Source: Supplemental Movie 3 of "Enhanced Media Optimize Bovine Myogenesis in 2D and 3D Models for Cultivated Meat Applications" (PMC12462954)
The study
The authors derive primary myoblast lines from cow muscles, differentiate them in culture in a conventional low-serum medium or in media with small molecules, and compare the resulting cells.

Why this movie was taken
It is one of three movies of 2D cultures, one per differentiation medium. It shows cells derived from abdominal muscle (M. obliquus externus abdominis, MA) myoblasts in iFRC medium: 10% fetal bovine serum, 10% serum replacement and bFGF, plus 5 µM Forskolin (cAMP agonist), 5 µM RepSox (TGF-β receptor inhibitor) and 3 µM CHIR99021 (GSK3-β inhibitor). The culture contains multinucleated myotubes (elongated fused muscle cells) and mononucleated cells; such lines can also include fibroblasts and fibro-adipogenic progenitors. The image appears to be label-free phase contrast, a single panel with no colour markers. The related still images are from day 10; the movie's exact day, frame interval and scale are not stated, and no clock or scale bar is visible in the frames supplied.

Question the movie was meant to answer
Do the myotubes in this medium show any movement of their own, and if so, where and with what timing?

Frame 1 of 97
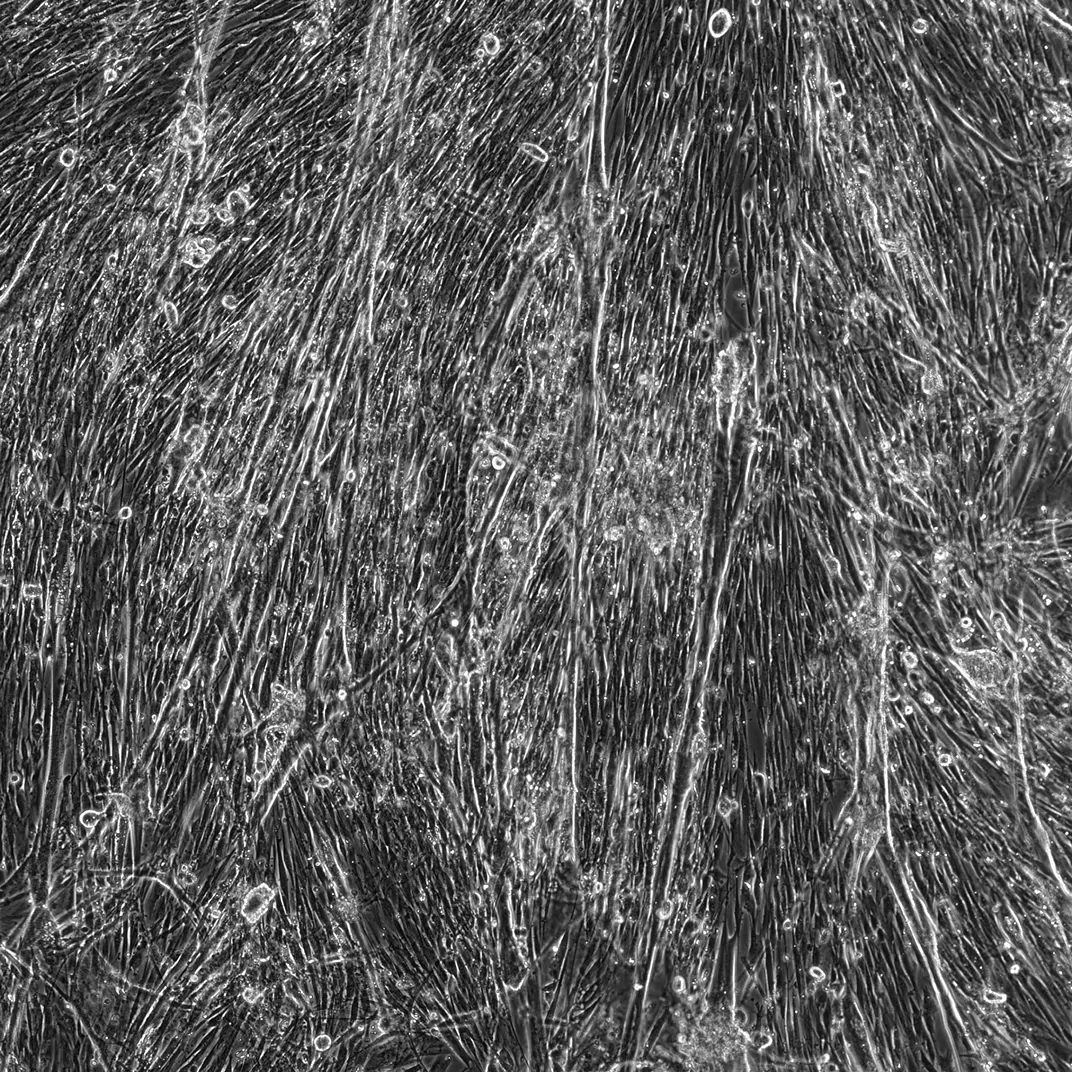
This is a crowded bovine muscle culture in which myoblasts have fused into myotubes, long cells sharing many nuclei, amid a dense sheet of cells that stayed unfused. In this unlabelled image the myotubes are probably the long, thick, bright-edged cables running for much of the field, some tapering or ending in granular, frayed-looking tips. Between them, thin spindle cells pack side by side in swirling, locally parallel domains; these could be unfused myoblasts, fibroblasts or fibro-adipogenic progenitors, which shape alone cannot separate. Rounded bodies and granular patches are probably dead or detaching cells and debris, common in long-term cultures.

In muscle generally, membrane depolarisation releases calcium from the sarcoplasmic reticulum, calcium frees actin for myosin, and sarcomeres shorten. Cultured myotubes can twitch without nerve once this machinery matures. Here forskolin raises cAMP, RepSox blocks TGF-β receptor signalling, which restrains myogenic differentiation, and CHIR99021 inhibits GSK3-β, stabilising β-catenin; together they may push myotubes toward that maturity. A related mixture of FGF2, forskolin, CHIR99021 and another TGF-β receptor inhibitor helped pig fibroblasts expressing MYOD1 form myotubes [PMC8117598].

The movie asks whether that has happened. A single frame shows long aligned cables, but neither their shared nuclei, their sarcomeres nor any contraction. The test is whether particular myotubes shorten and relax repeatedly, together or independently, while neighbours are only tugged passively.

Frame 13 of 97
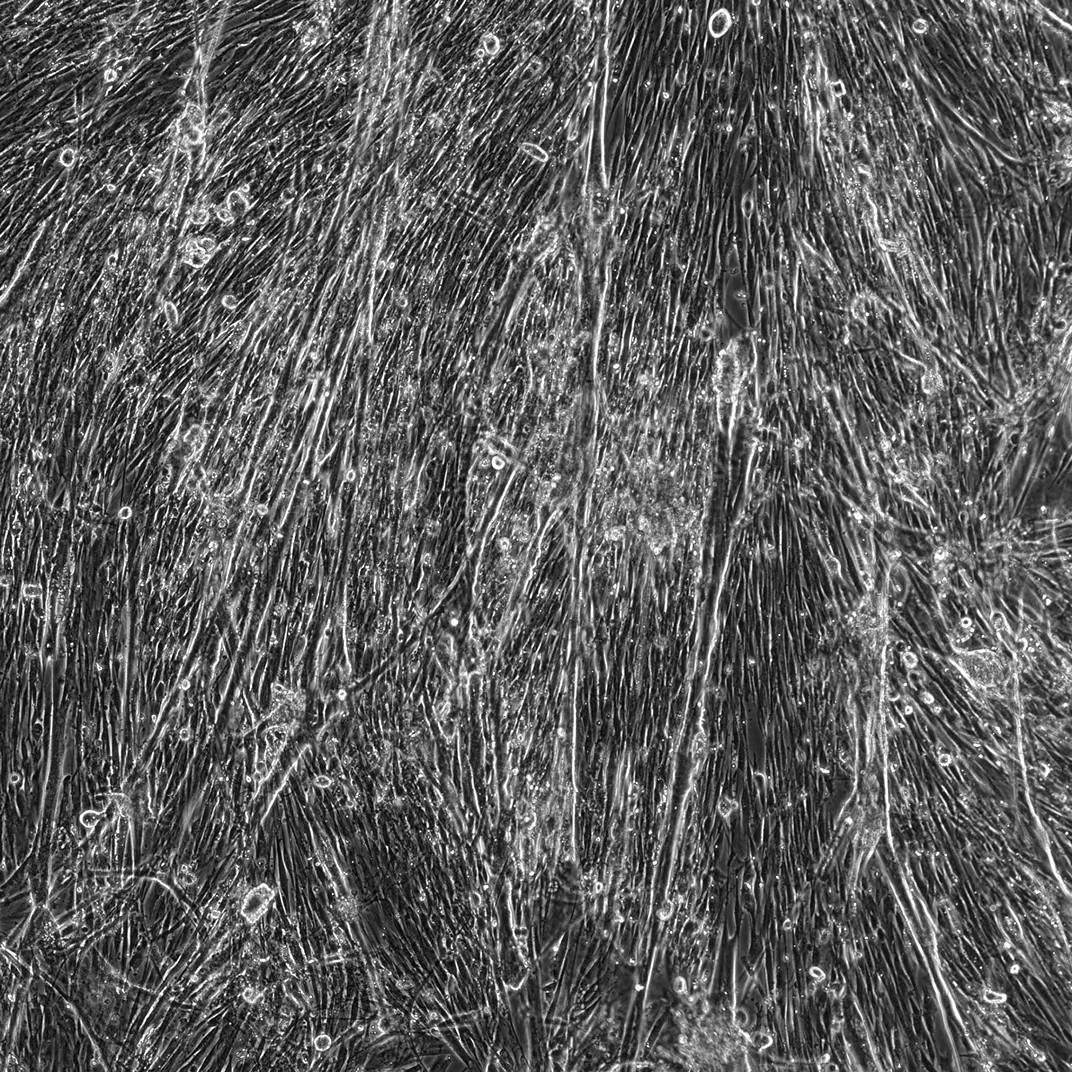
Myotubes are contracting from the opening frames. The thick myotube with the granular end, other long cables across the field and a hub near the imaged edge, where several strands converge, shift back and forth almost in step. The visible cables are shortest, with the hub drawn into the field, around frames 4, 9 and 11; they lengthen again, with the hub moving back toward the edge, by frames 2, 7–8, 10 and 12. The shortened state is probably contraction, although cables that continue out of view make the phase uncertain. The movements are small: the hub travels only about 0.4% of the field's width, and the thick myotube changes length by less than 1%.

The spindle cells packed in the domains between cables keep their places, which rules out drift of the whole view. The force therefore belongs to the cables, and the unfused sheet is carried only where it touches them. Reversal within one frame fits calcium release and re-uptake by muscle cells rather than slow traction by crawling cells.

Some cycles take only two frames, the shortest that this sampling can show, so faster twitches would be missed. Synchrony this early suggests a shared signal or a mechanical link.

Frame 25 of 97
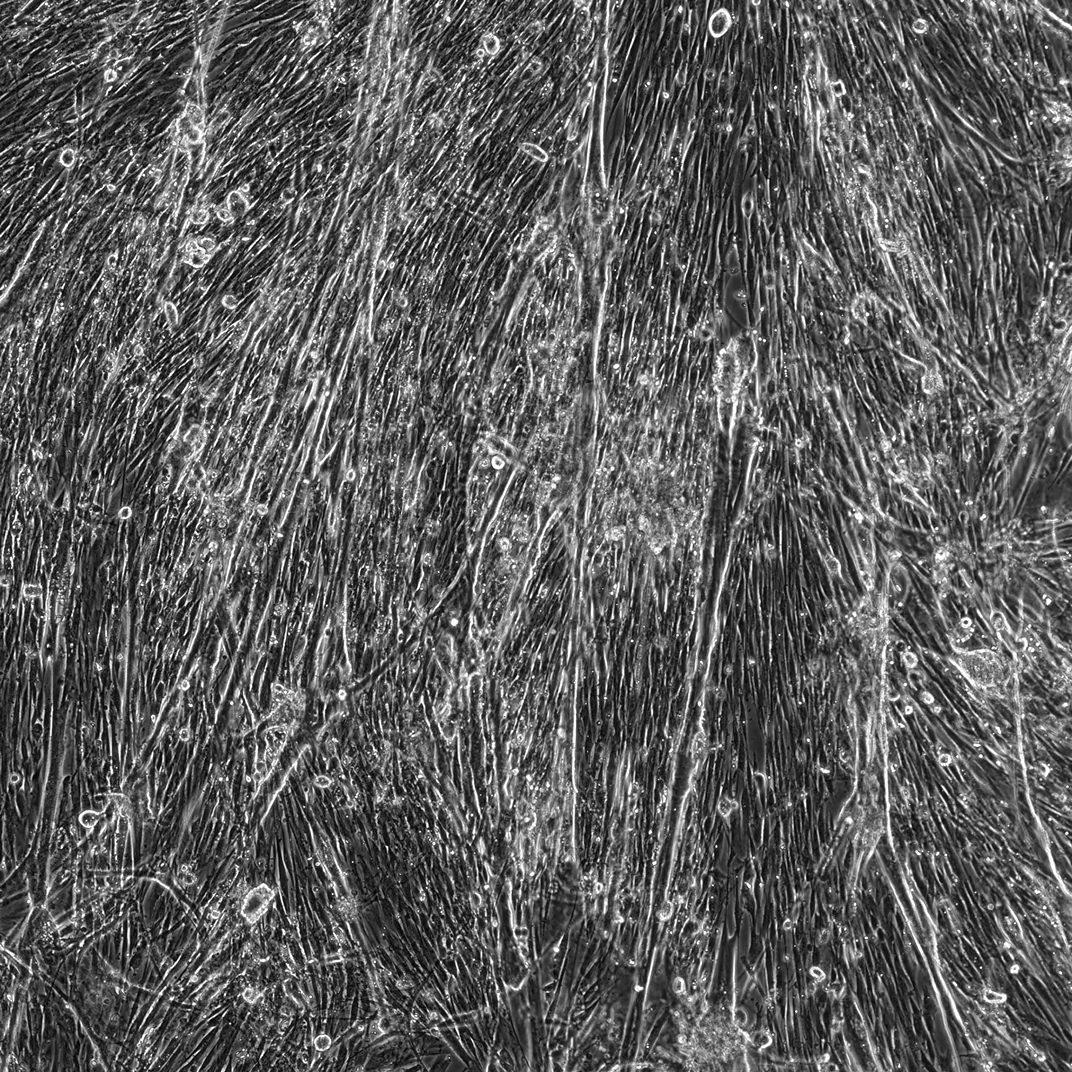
The myotubes keep contracting together, now with a longer release in the middle. The cables shorten and the hub is drawn into the field around frames 14, 17–18 and 23; the thick myotube joins each time, reaching its last shortened position a frame after the hub. At 14–15 the hub stays inward for two frames, as if the pull were held or two twitches ran together. From frame 19 to 22 it stays out toward the edge, and it is furthest out at frame 20, before the next pull.

The spindle cells in the domains between the cables do not follow, so most of the unfused sheet is not producing or transmitting this movement. Cells pressed directly against a cable, and the rounded body beside the thick myotube's short side process, are tugged with it.

Intervals of about three to six frames between pulls make this irregular firing rather than a metronome. Such irregularity is expected if each burst of calcium release depends on a myotube's own membrane reaching threshold, but the shared timing shows that the myotubes are not independent.

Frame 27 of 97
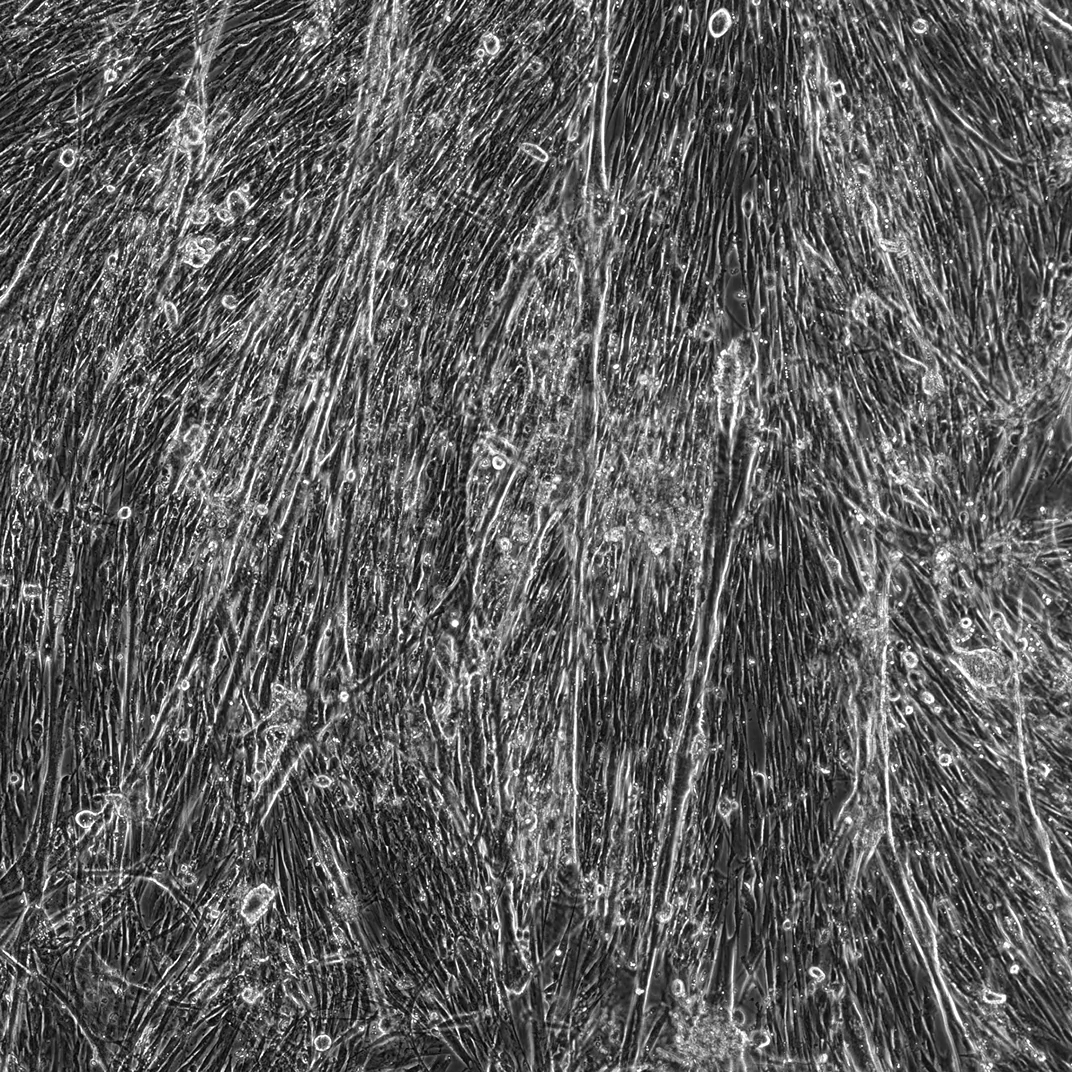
The myotube network is released outward rather than shortened: the hub moves out of the field, toward its edge, in two successive steps, reaching its furthest position so far. The junction, the ring-shaped body beside it and the arched strand travel together. At the same time the thick myotube with the granular end lengthens, mostly in the first step, and its granular end swings toward the neighbouring fan of strands. A cable with a curved end, far from the hub, also makes its largest shift so far.

Since the visible cables are longer now than in the earlier pulls, relaxation with elastic recoil is probably the better reading. A myotube lying beyond the edge could instead be hauling the hub outward, and the large size of this excursion leaves room for that.

The spindle domains and the large rounded body on the oblique strand nearby stay in place, so this is neither stage drift nor a wave in the medium. Activity is not local to the hub, because cables across the field change in the same two steps.

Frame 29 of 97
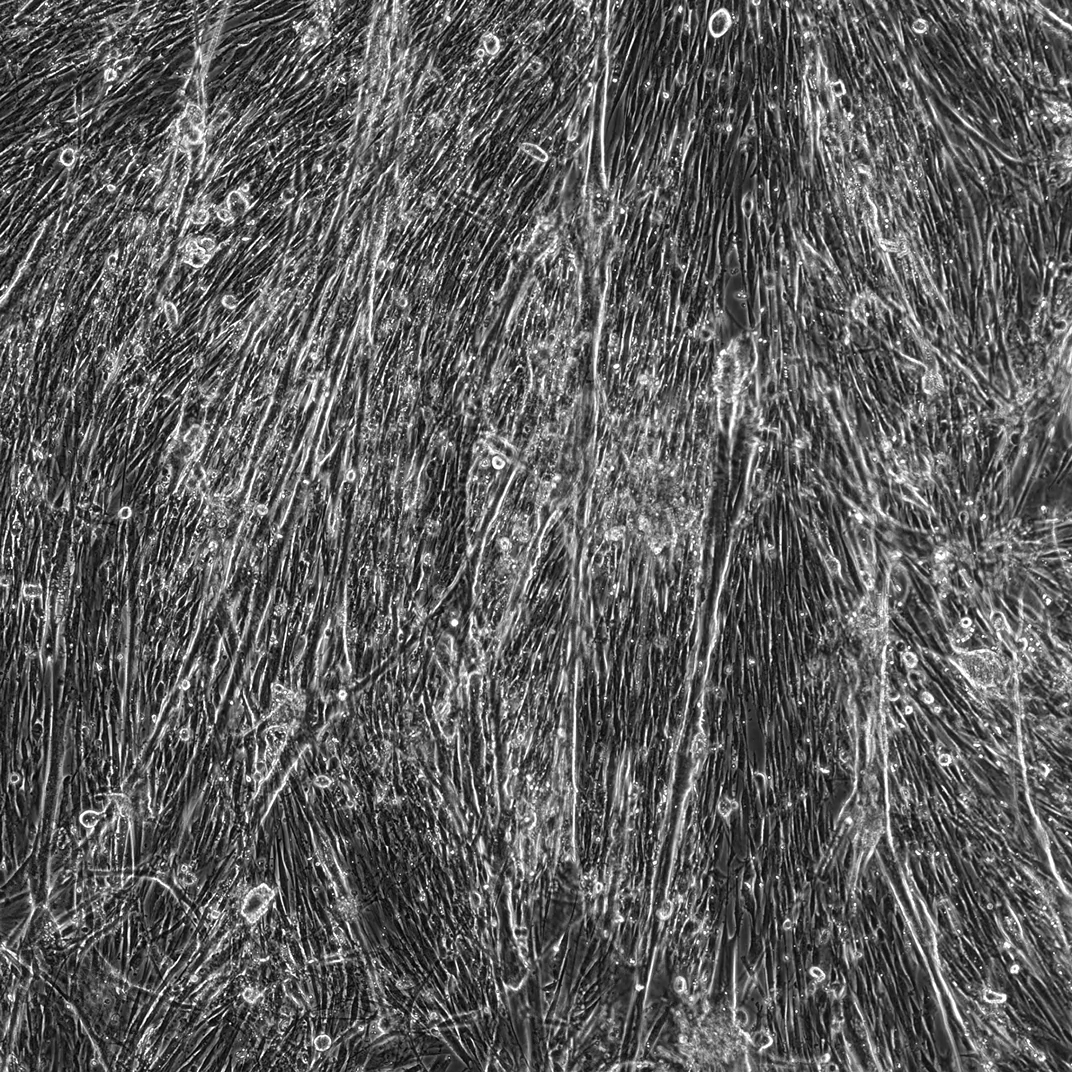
The myotubes probably contract, drawing the hub back into the field. The hub's junction, the ring-shaped body and the arched strand reverse completely in two steps and finish further in than where the previous outward movement started. The thick myotube holds its long state for the first step and then shortens in the second, together with the strands beside its granular end. The curved-ended cable far from the hub comes back over the same two steps.

Full, fast reversal strengthens a muscle origin over slow traction by unfused cells. In muscle, calcium release lets myosin pull on actin, and the next lengthening would need SERCA to pump that calcium back; neither step is imaged here.

The large rounded body on the oblique strand does not move, and the spindle domains are unmoved too. The shared final step at distant sites favours excitation reaching several myotubes within one frame, although tension passed along connected cables could contribute. The small difference between hub and thick myotube in the first step suggests that they are not one rigid unit.

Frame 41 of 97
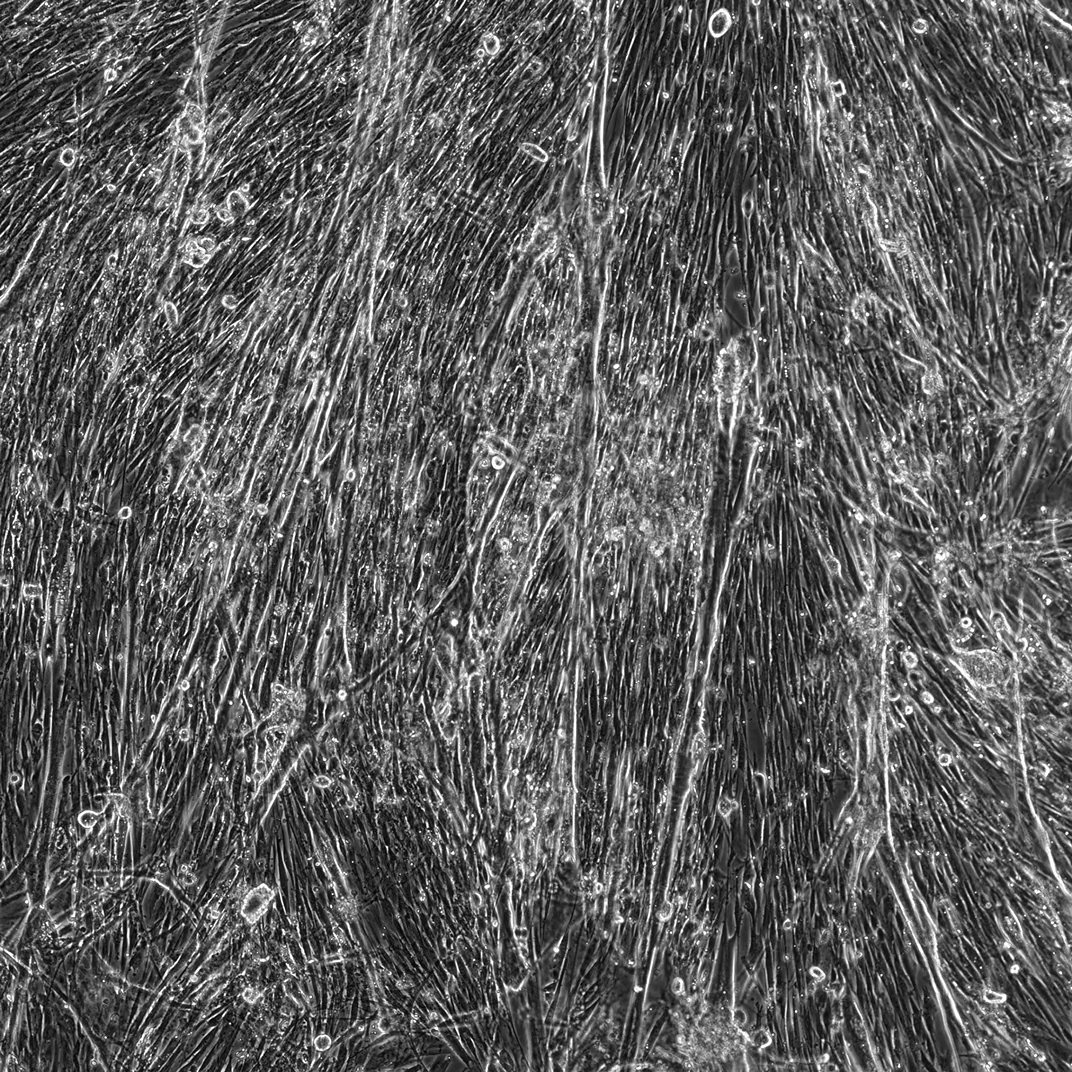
The myotubes are far from quiet: they repeat the pull about every four frames. After the contraction at frame 29 the hub moves out at 30–31, comes in again at 32–33, out again by 34–36, in at 37, and then out toward the edge at 39–40 before easing back at 41. Cables elsewhere, including the strands beside the granular end and those near the edge opposite the hub, mostly follow the same sequence.

The thick myotube also fires repeatedly, but not always in the same step as the hub. It is already short at 32 and lengthening by 33, when the hub is still moving inward. It shortens again at 35, when the hub hardly responds, and at 37. The culture may therefore hold more than one group of contracting cells, usually but not always recruited together.

Such partial independence argues against one disturbance shaking the whole dish, which should move every site alike. Incomplete electrical coupling could give this pattern, with excitation sometimes failing to cross between myotubes. The spindle domains stay still throughout.

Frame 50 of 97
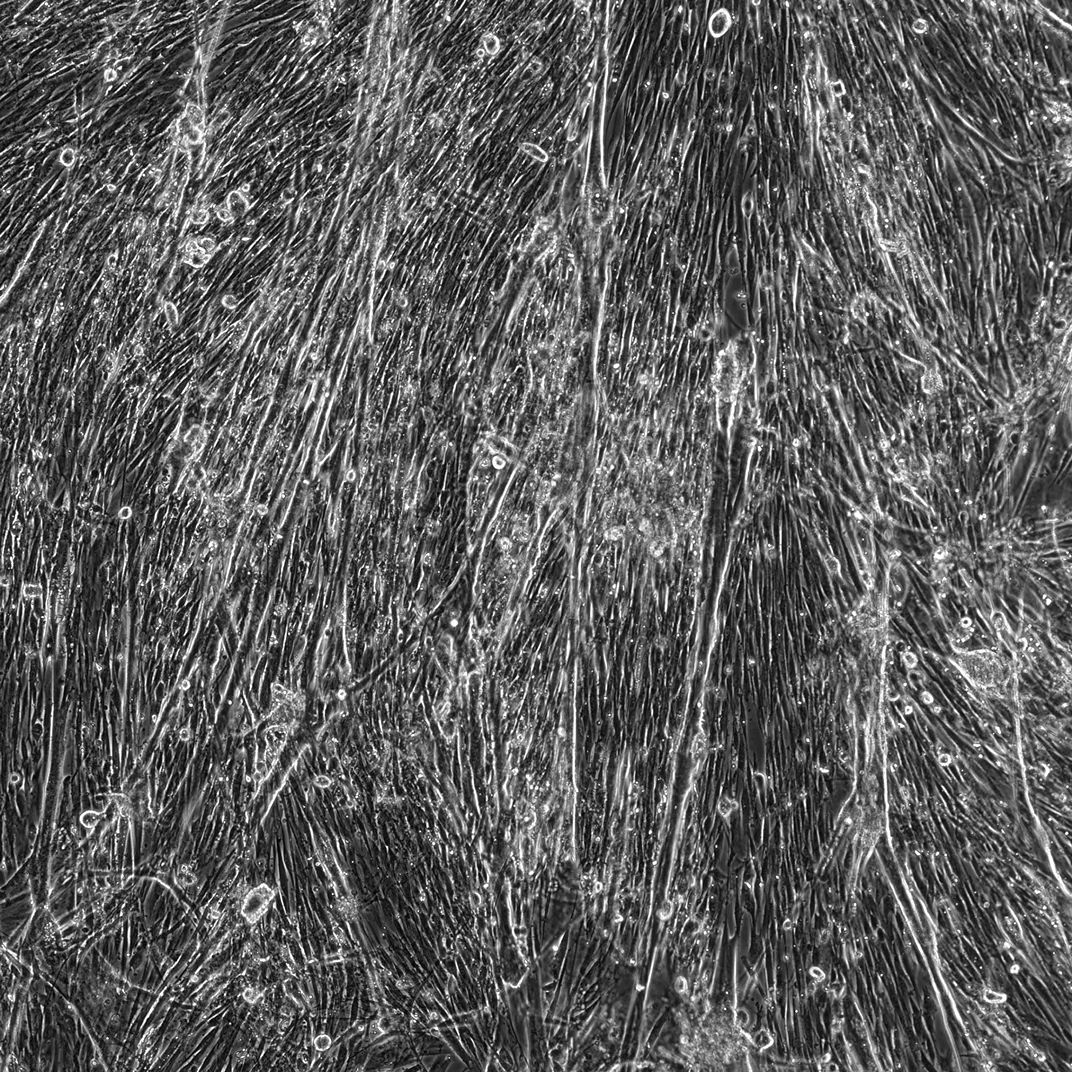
The myotubes first give a quick shared twitch and then a slow, building pull. At frame 42 the hub jumps into the field and the thick myotube shortens in a single step; both have lengthened by 45. From then on the hub is drawn inward in successive steps, reaching the end of that travel at frames 49–50. The cables near the opposite edge move with it, while the thick myotube stays long for two or three more frames and reaches its shortened position only at frame 50.

A contraction that builds over about five frames differs from the one-step twitches. It may be sustained calcium with force that summates, a series of twitches too fast for this sampling, or recruitment of one myotube after another. The later shortening of the thick myotube fits gradual recruitment best, but this remains a guess.

The granular end takes part, shifting sideways as the pull develops, so it is not simply anchored dead material. Neighbouring spindle domains do not move. Nothing here shows whether forskolin, RepSox or CHIR99021 affects excitability.

